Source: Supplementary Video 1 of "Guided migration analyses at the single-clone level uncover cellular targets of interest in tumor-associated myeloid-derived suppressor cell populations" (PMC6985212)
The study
The authors film myeloid-derived suppressor cells (MDSCs), immune cells that suppress immunity within tumours, on microtextured PDMS (parallel ridges and grooves, about 2 µm wide, 2 µm tall, 2 µm apart) or on standard tissue culture polystyrene (TCP), and track single cells by hand.

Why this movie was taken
From the text and file order, it is the TCP control, with the mouse MDSC line MSC-2, unsorted, in regular medium on a flat surface; no ridges are visible in the frames. The file's own caption gives only the video number. Single panel, greyscale transmitted light, no fluorescent marker. Cells were seeded and left to adhere for several hours before filming. The methods state one image every 10 min for over 16 h; the movie has 50 frames, so its exact frame interval and total span are unsure. No clock or scale bar is visible.

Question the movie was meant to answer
What shapes do individual MSC-2 cells take on a flat surface without aligned texture, and how, if at all, do they move over hours?

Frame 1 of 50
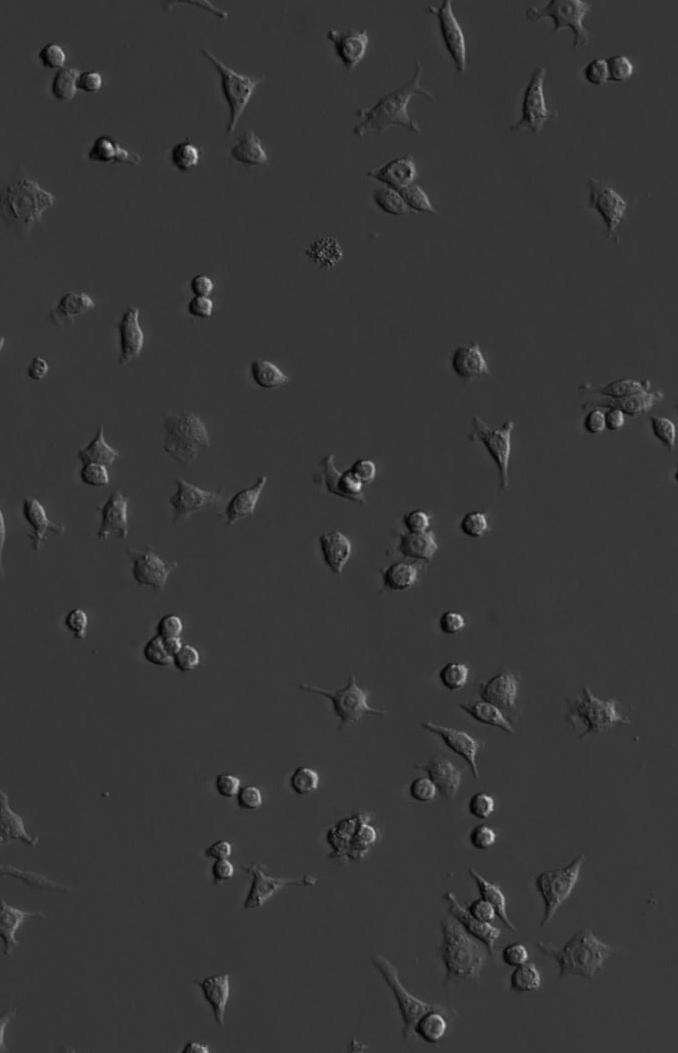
MSC-2 cells are an immortalised mouse line that models myeloid-derived suppressor cells, the immune cells that restrain T cells in tumours. To reach and spread within a tumour, such cells must crawl: in adherent myeloid cells generally, actin polymerisation pushes out protrusions, integrin-based contacts grip the surface, and myosin contraction pulls the rear forward. The nearly featureless plastic offers no ridges to line up adhesions and actin, so this film asks what shape and direction the cells generate on their own.

Even after hours of adhesion, the population is strikingly mixed. Many cells remain round and tall, with the steep edges that give strong relief contrast, so they are probably weakly spread or preparing to divide. Others have flattened into thin, ragged-edged sheets with visible nuclei, and still others are spindles or stars, such as the central cell extending several thin processes at once. The elongated cells point in various directions, with no obvious common axis. Several round cells sit in touching pairs, which could be recent daughters or chance neighbours. One isolated cell in the upper half is a cluster of small granules or blebs, possibly dying. A single frame cannot show which protrusions are advancing or whether any cell is migrating.

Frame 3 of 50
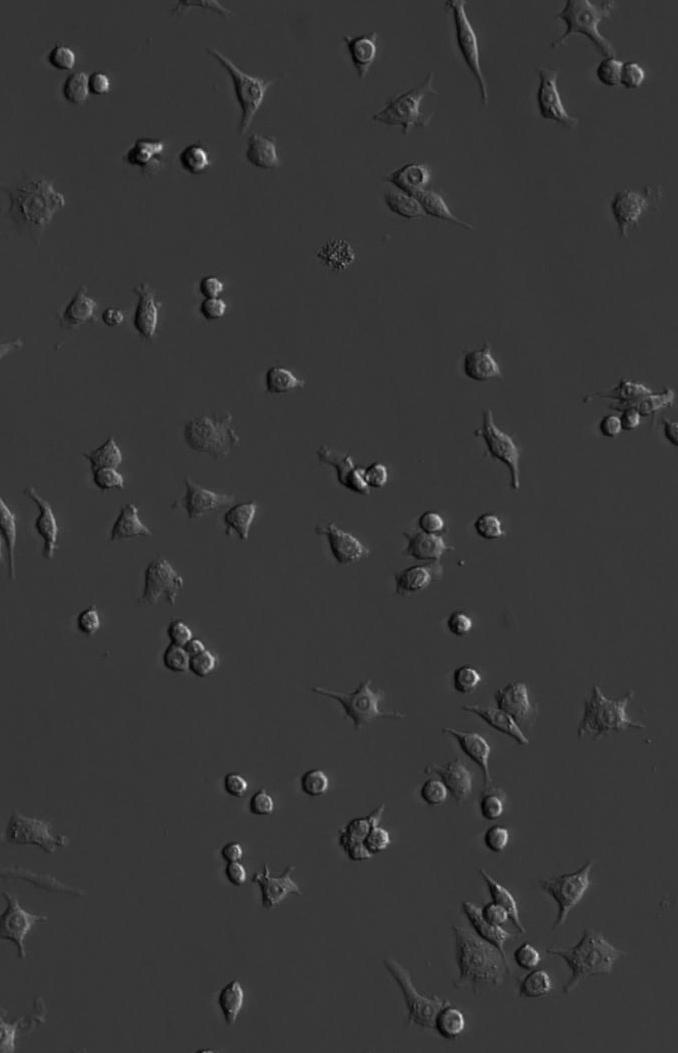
The spread MSC-2 cells are remodelling faster than they travel, extending and retracting protrusions without a shared direction. The spindle at the upper edge lengthens into a thin, two-ended form, while an angular cell low in the field pulls in its long side arm and becomes compact. Near the centre left, another spindle shortens into a triangle and shifts down. The teardrop cell above the star-shaped one loses its lower tail and forms a new point on the opposite side, suggesting that its front-rear axis is easily reset. Probably, local actin-driven protrusion competes with myosin-driven retraction, with no ridges to stabilise one axis.

The star-shaped cell keeps its long processes and the round cells barely change, moving together with a slight field shift that is not migration. None of the round cells visibly divides, so many may simply be weakly spread. The isolated granular cluster stays inert, consistent with death. A small round body at the left jumps several cell widths in one frame, more like a loose cell or debris drifting than crawling.

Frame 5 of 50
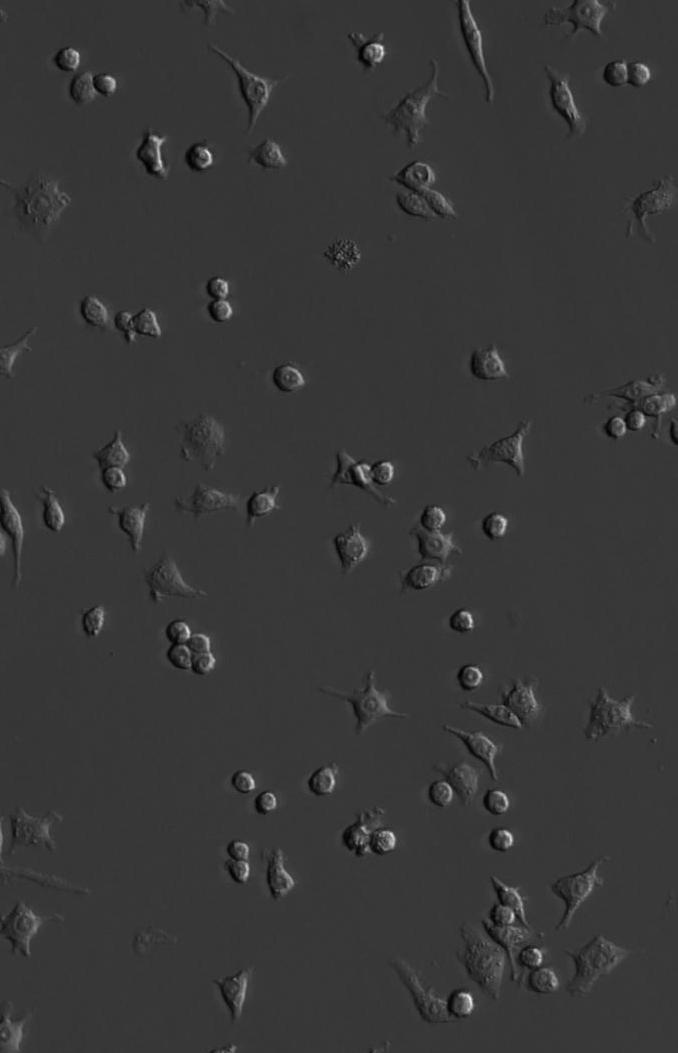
The spread MSC-2 cells keep resetting their front-rear axis, often by passing through a compact state. Right of centre, a spindle with a downward tail first contracts into a short star, then becomes a triangle with its longest point upward and to the side. At centre left, the upward-pointing triangle rounds in and re-extends downward. Its lower neighbour instead turns from a ragged sheet into a tapered cell with one long tail. Probably, contractile retraction erases old protrusions and new actin-driven ones form wherever adhesion takes hold, so most shape change yields little net displacement. The star-shaped cell fits this: it keeps both side arms and adds an upward one, yet barely moves.

Rounding is reversible for some cells: one near the upper edge pulls in its spread body and turns tall and round, while a round cell in the lower half begins to push out a small protrusion. Most other round cells stay put. In the upper left, a spindle elongates, then contracts against a small granular body; uptake cannot be told from contact.

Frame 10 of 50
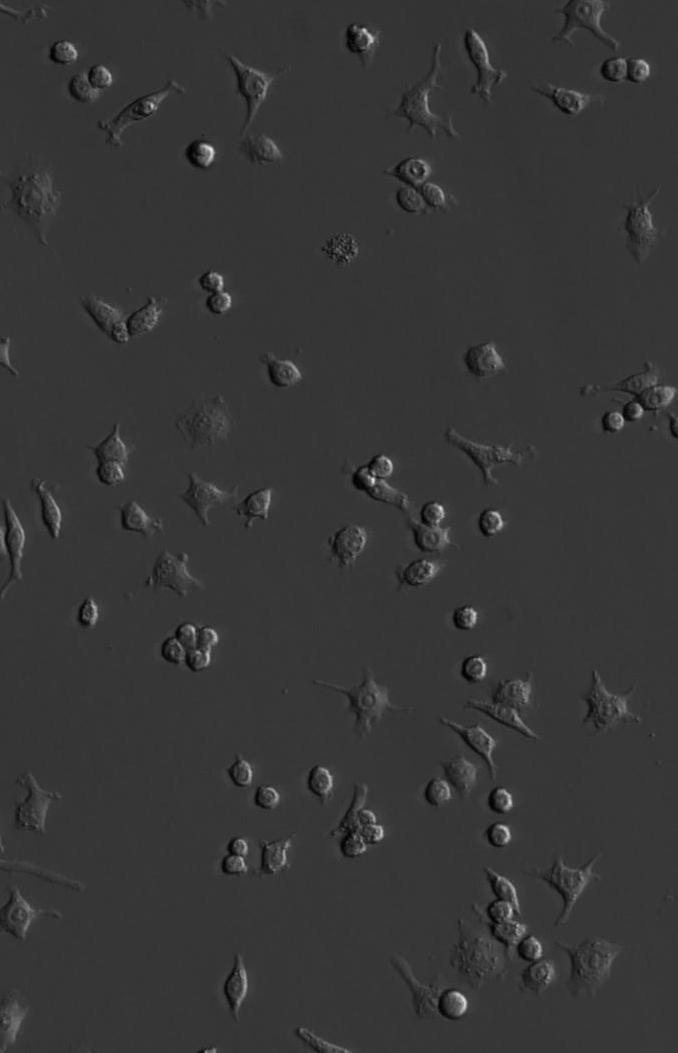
The MSC-2 cells can turn a polarity reset into real travel, though most still spend it on turning in place. In the upper left, the compact cell briefly stretches, contracts into a several-pronged form, then flattens into a long oblique spindle about one to two round-cell diameters from where it began, while its round neighbour barely moves. By contrast, the triangular cell right of centre rebuilds along a nearly perpendicular axis with little net displacement, and the upper-right spindle passes through a short star before pointing sideways. Probably, net movement requires one front to win long enough for the rear to detach.

The central star-shaped cell shows the opposite case: its lower edge broadens and its upward arm shortens, but its long left arm persists and its nucleus stays put, as if opposing adhesions balance.

Contact does not prevent protrusion: a cell in the lower clump extends a long upward body. The isolated round cell above centre flattens and sends out a point, supporting reversible rounding. No division is evident.

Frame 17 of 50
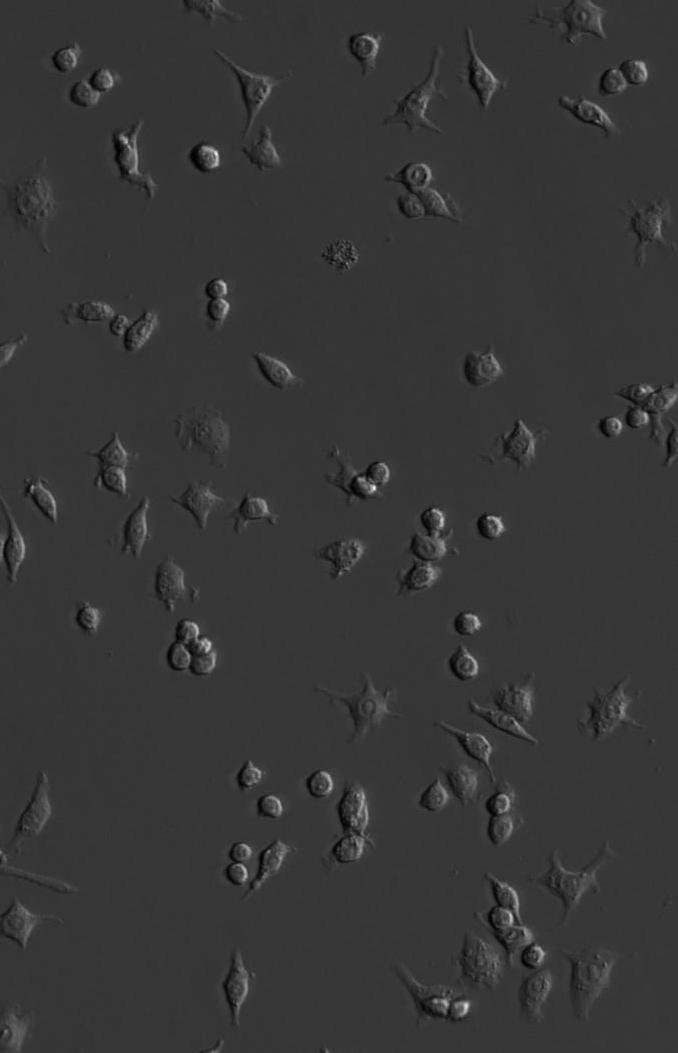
At least one MSC-2 cell has now probably divided. Near the bottom, a large, smooth, tall round cell beside a spread neighbour, round since the first frame, holds its shape for a few frames more, then abruptly becomes a lumpy two-lobed body and ends as two smaller touching bodies. This fits mitotic rounding followed by cytokinesis, with blebbing probably reflecting cortical contraction, though fragmentation by death is not excluded. Most other round cells are smaller and persist without dividing, so they are more likely weakly adherent than mitotic.

A polarity reset can also undo earlier travel. The upper-left spindle contracts into a tall body with a thin tail, then re-extends nearly perpendicular to its old axis about one and a half round-cell diameters lower, almost exactly where it began the film. Right of centre, another cell compacts, sends up one long arm, then withdraws it into a star, with its nucleus about one diameter from where this reset began and again near its original position. Probably each new front forms with little memory of the last, so steps cancel. The central star-shaped cell remains anchored, while a few round cells to its right begin extending points, again supporting reversible spreading.

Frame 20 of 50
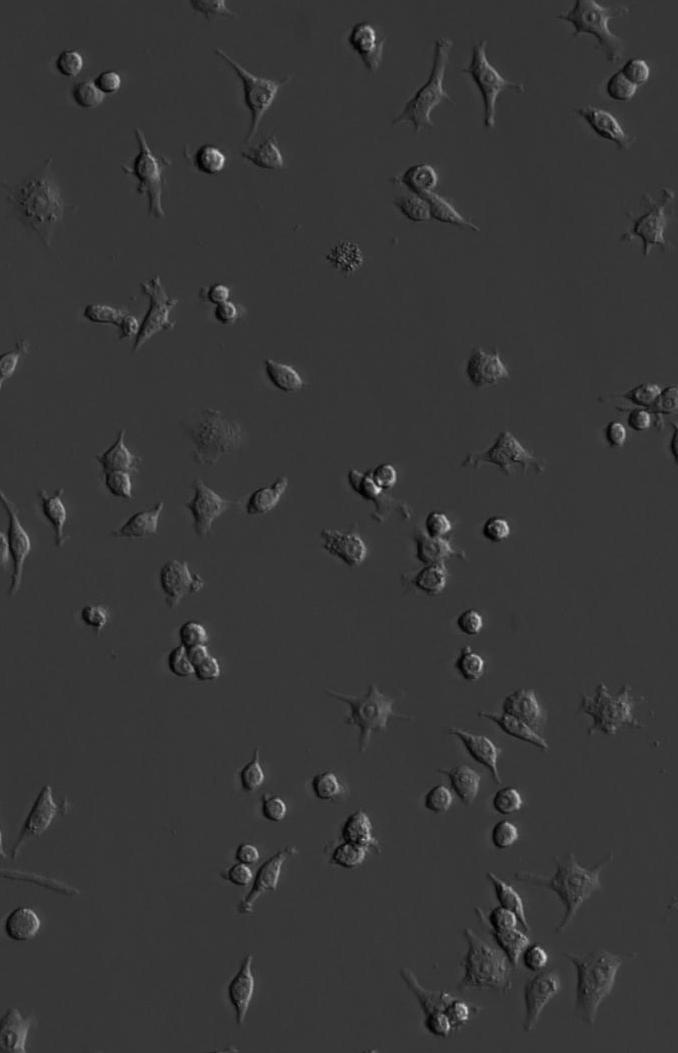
An MSC-2 cell near the lower left is probably entering mitosis. It begins as a spread star, withdraws its arms into a polygon over the next two frames, then becomes a smooth, tall disc wider than most round cells. In dividing adherent cells generally, adhesions loosen while cortical tension and internal pressure round the body. Division is not yet visible, so detachment remains possible. The suspected daughters near the bottom stay rounded and touching, but one looks lumpy, leaving their fate unsettled.

Elsewhere, polarity resets continue. A small spindle at centre left rounds up, then re-extends within a frame, while a nearby cell swings from upright to oblique with little travel. The upper-left cell thins into a two-ended spindle.

Contacts between round cells are weak: right of the star-shaped cell, the upper member of a touching pair draws in a spread edge, and the two separate. Retracting tension probably contributes. The star-shaped cell remains in place.

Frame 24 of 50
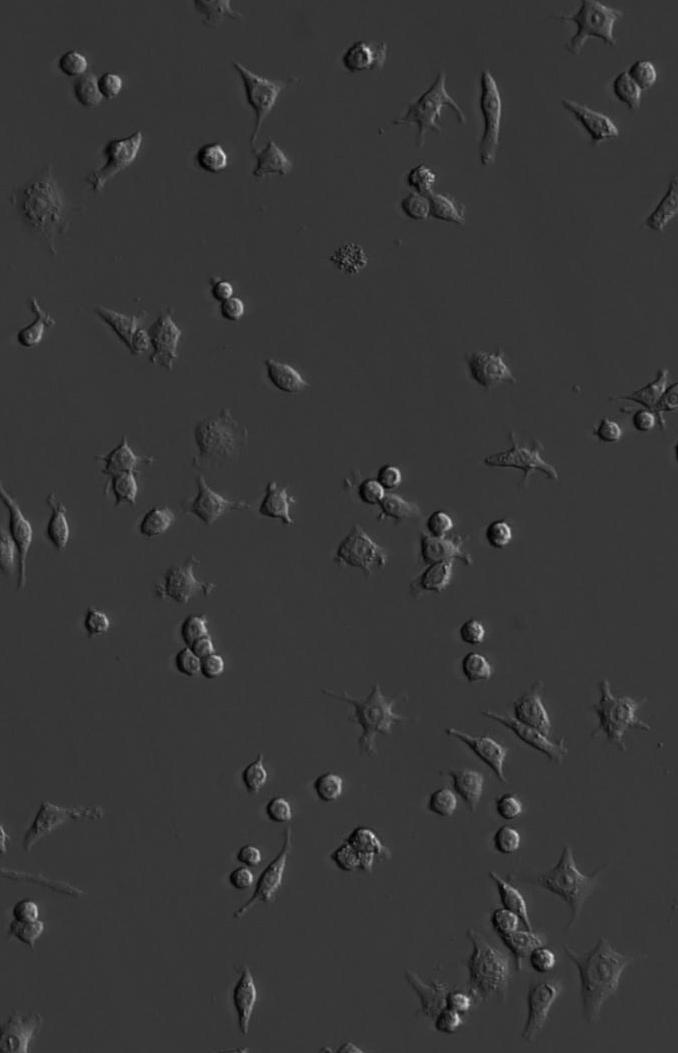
At least one MSC-2 cell has now clearly divided. The smooth disc near the lower left stays round through two more frames, then is replaced by two stacked, smaller bodies, confirming the mitotic entry suspected earlier. Within a frame the lower daughter puts out short points, so adhesion resumes quickly, while its sister stays round. The earlier suspected pair near the bottom now looks smoother and remains intact, which favours division over fragmentation.

Loss accompanies this gain: the upper cell of the trio above centre abruptly turns from a smooth ring into a knobbly cluster, then shrinks. Probably this is apoptotic blebbing, since no paired daughters appear.

Polarity resets continue to allow some travel. The upper-left spindle rounds within two frames, then re-extends obliquely, about one round-cell diameter away. Right of centre, the triangular cell stretches sideways into a long spindle, then shortens with its body shifted forward, consistent with front extension followed by rear retraction. The central star-shaped cell remains anchored.

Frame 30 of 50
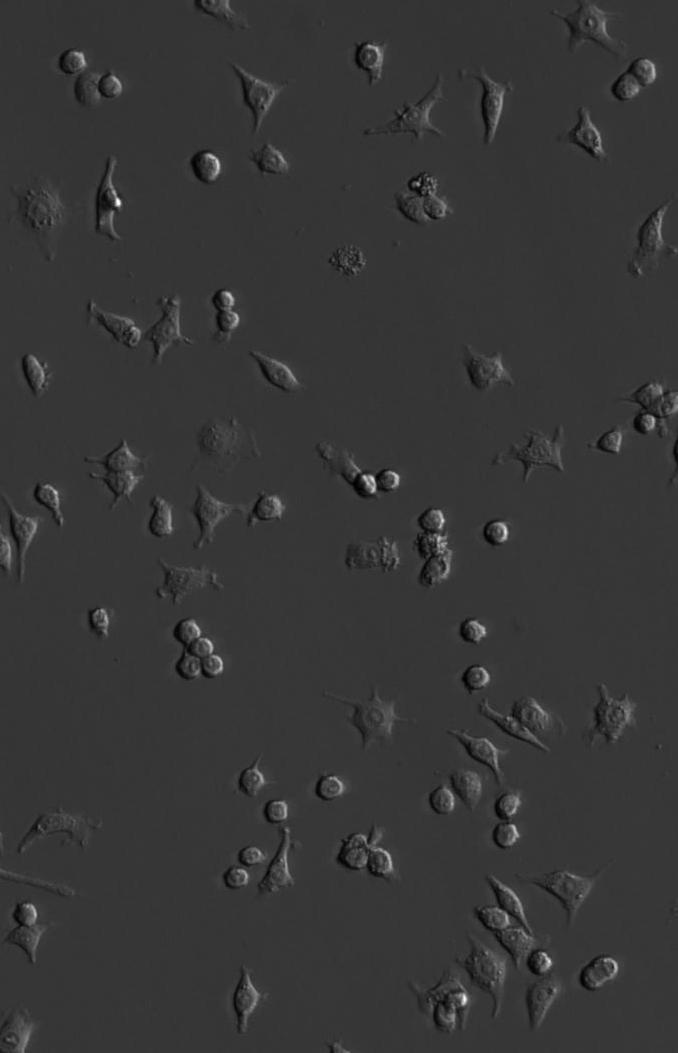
Another MSC-2 cell has divided, this time with the whole sequence visible. A large spread star near the lower right edge withdraws its arms into a compact polygon, becomes a smooth, tall disc within about a frame, holds that shape for roughly three frames, then pinches into two lobes, consistent with cytokinesis. The lower-left daughters stay touching but recover unequally: one spreads into a tailed triangle while its sister remains round, so re-adhesion is not synchronised.

Polarity resets still carry some cells along. The upper-left spindle contracts into a tall body trailing a thin tail, then extends again as an upright spindle, with its body more than one round-cell diameter lower. Right of centre, the long spindle passes through a forked form and ends as a ragged star, with its nucleus carried nearly one round-cell diameter farther in the same sideways direction as before. Two successive steps along one line show that a reset need not erase direction, though the star's several competing fronts leave the next step open.

The middle cell of the central clump turns knobbly in the last two frames, either blebbing contraction or early death. The knobbly cell of the upper trio has not recovered, favouring death.

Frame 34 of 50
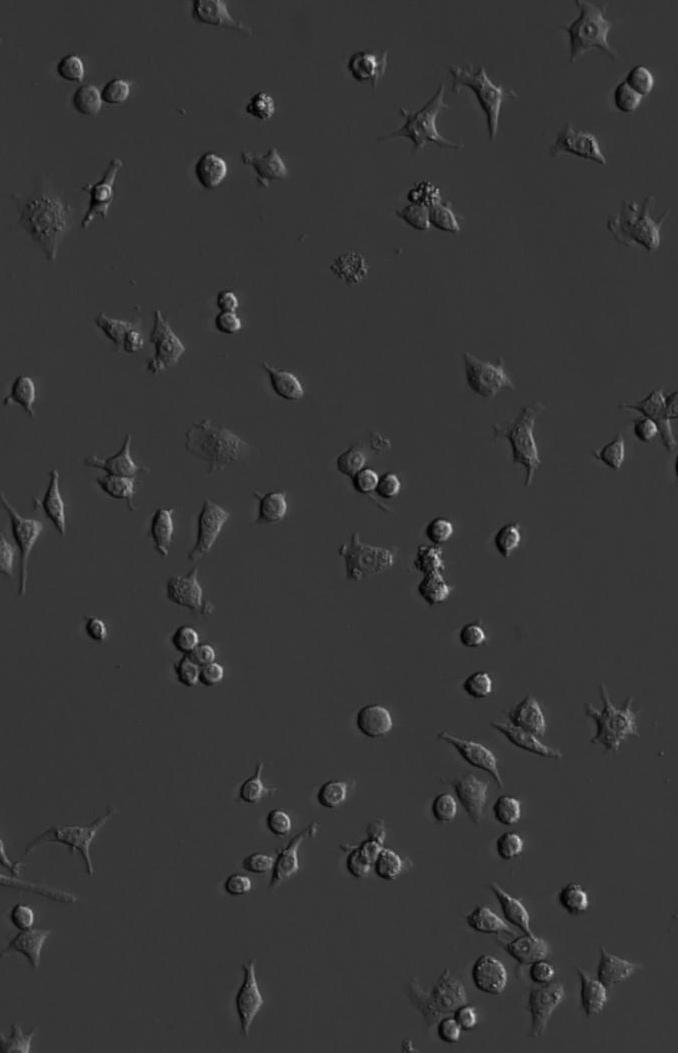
The central MSC-2 star cell finally gives up its anchorage, probably to divide. Its side arms shorten first, then within one frame it becomes a broad, smooth disc in the same place and stays round through the current frame. Its adhesions therefore seem to have been released by cell-cycle rounding rather than by one front winning; cytokinesis is not yet visible.

The pinched cell at lower right completes division: its daughters separate in one frame and both become angular, spread cells within about three. The lower-left pair still has one round daughter, so re-adhesion varies between divisions. A large star nearby withdraws and rounds, then looks smaller and rougher, leaving its fate unclear. A spread neighbour in the cluster also rounds late.

Rounding can also mean loss. Near the top, a spread cell collapses within a frame into a small, knobbly body that never re-spreads, probably apoptosis. The central clump's middle cell also stays knobbly and shrunken, favouring death over transient blebbing.

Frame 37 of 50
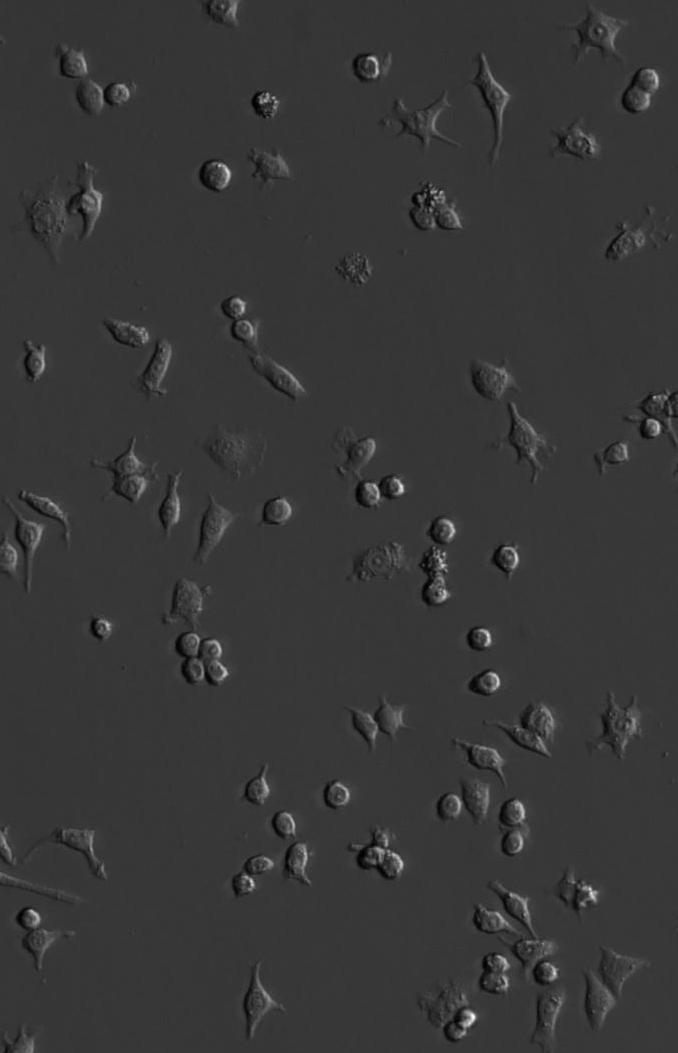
The central MSC-2 cell completes its division and its daughters regain adhesion quickly. The smooth disc is replaced by two touching lobes within one frame. Both daughters flatten by the next and carry pointed protrusions by the current frame, still where the mother was anchored. Probably mitotic exit restores integrin adhesion and actin-driven protrusion, letting each daughter build a new polarity. The rounded cell in the lower-right cluster also divides, holding its disc for one more frame, pinching into two lobes, then forming a still-round pair. The other rounded star resolves into two bodies within a frame: one flattens at once, while the other stays tall against it and blebs, so this is probably a division with very unequal re-adhesion.

At upper left, a spread cell may have engulfed the small granular body that has long been stuck to it. The body is still distinct at the start, then merges with that end of the cell, which is now coarsely granular with no separate body beside it. Monocytic suppressor cells from mice can take up apoptotic cells [PMC11466183]; transmitted light cannot prove internalisation here.

Resets continue. The oblique teardrop left of centre extends into a long spindle that reaches a round pair. Near the upper-right edge, a spread cell narrows and its body shifts away from thin trailing strands, consistent with rear retraction from lingering adhesions.

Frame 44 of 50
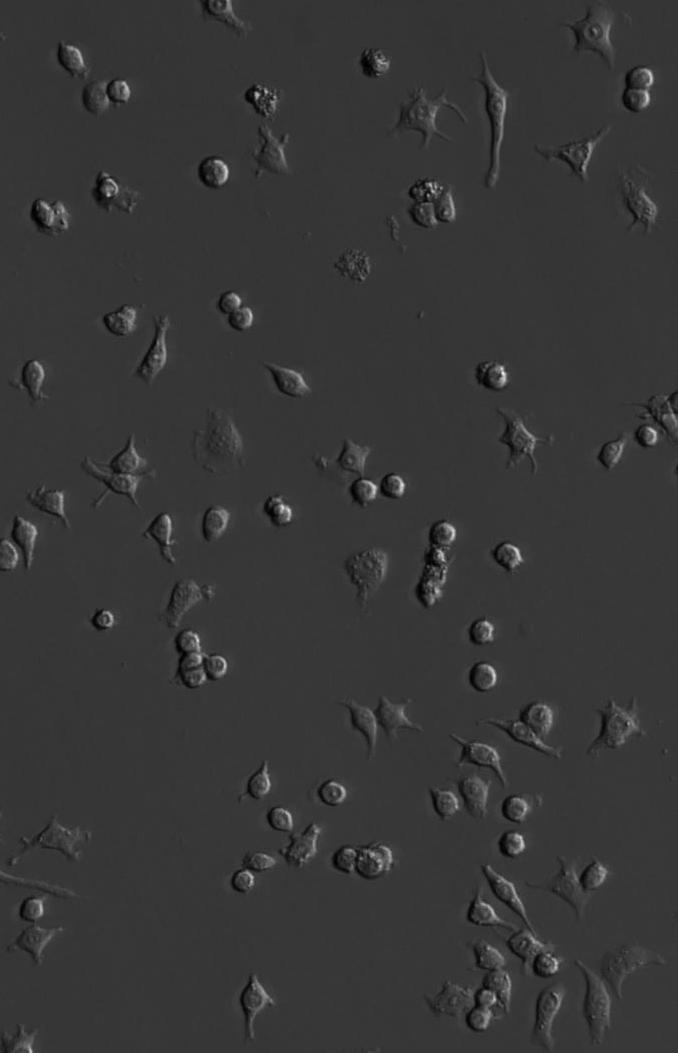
The MSC-2 cells now divide at several places while their neighbours keep resetting polarity. Right of centre, a flattened cell withdraws into a smooth disc, holds it for about three frames and is now lobed, starting cytokinesis. At centre left, a small spiky cell that had drawn in its points stays a smooth disc for about five frames and now splits into two. The large, thin sheet at upper left also rounds, holds its disc for about three frames, furrows, and is now two unequal, rough lobes, more likely division than death. At lower right, the spread daughter becomes a star while its sister remains tall against it, so unequal re-adhesion can last many frames.

Loss continues as well. Near the top, a persistent round cell abruptly becomes granular and knobbly, probably apoptotic. The lower cell of the central clump also blebs and turns two-lobed beside its dead-looking neighbour, with its fate open. The upper-left cell that merged with the granular body draws in its tail and becomes compact and lumpy.

The central daughters keep their pointed shapes beside each other, so regaining protrusions has not yet produced travel. The oblique spindle drops its contact with the round pair and shortens. The upper-right cell reverses, its body re-spreading toward its former trailing strands; these residual adhesions perhaps gave the new front its footing, so front and rear remain interchangeable.

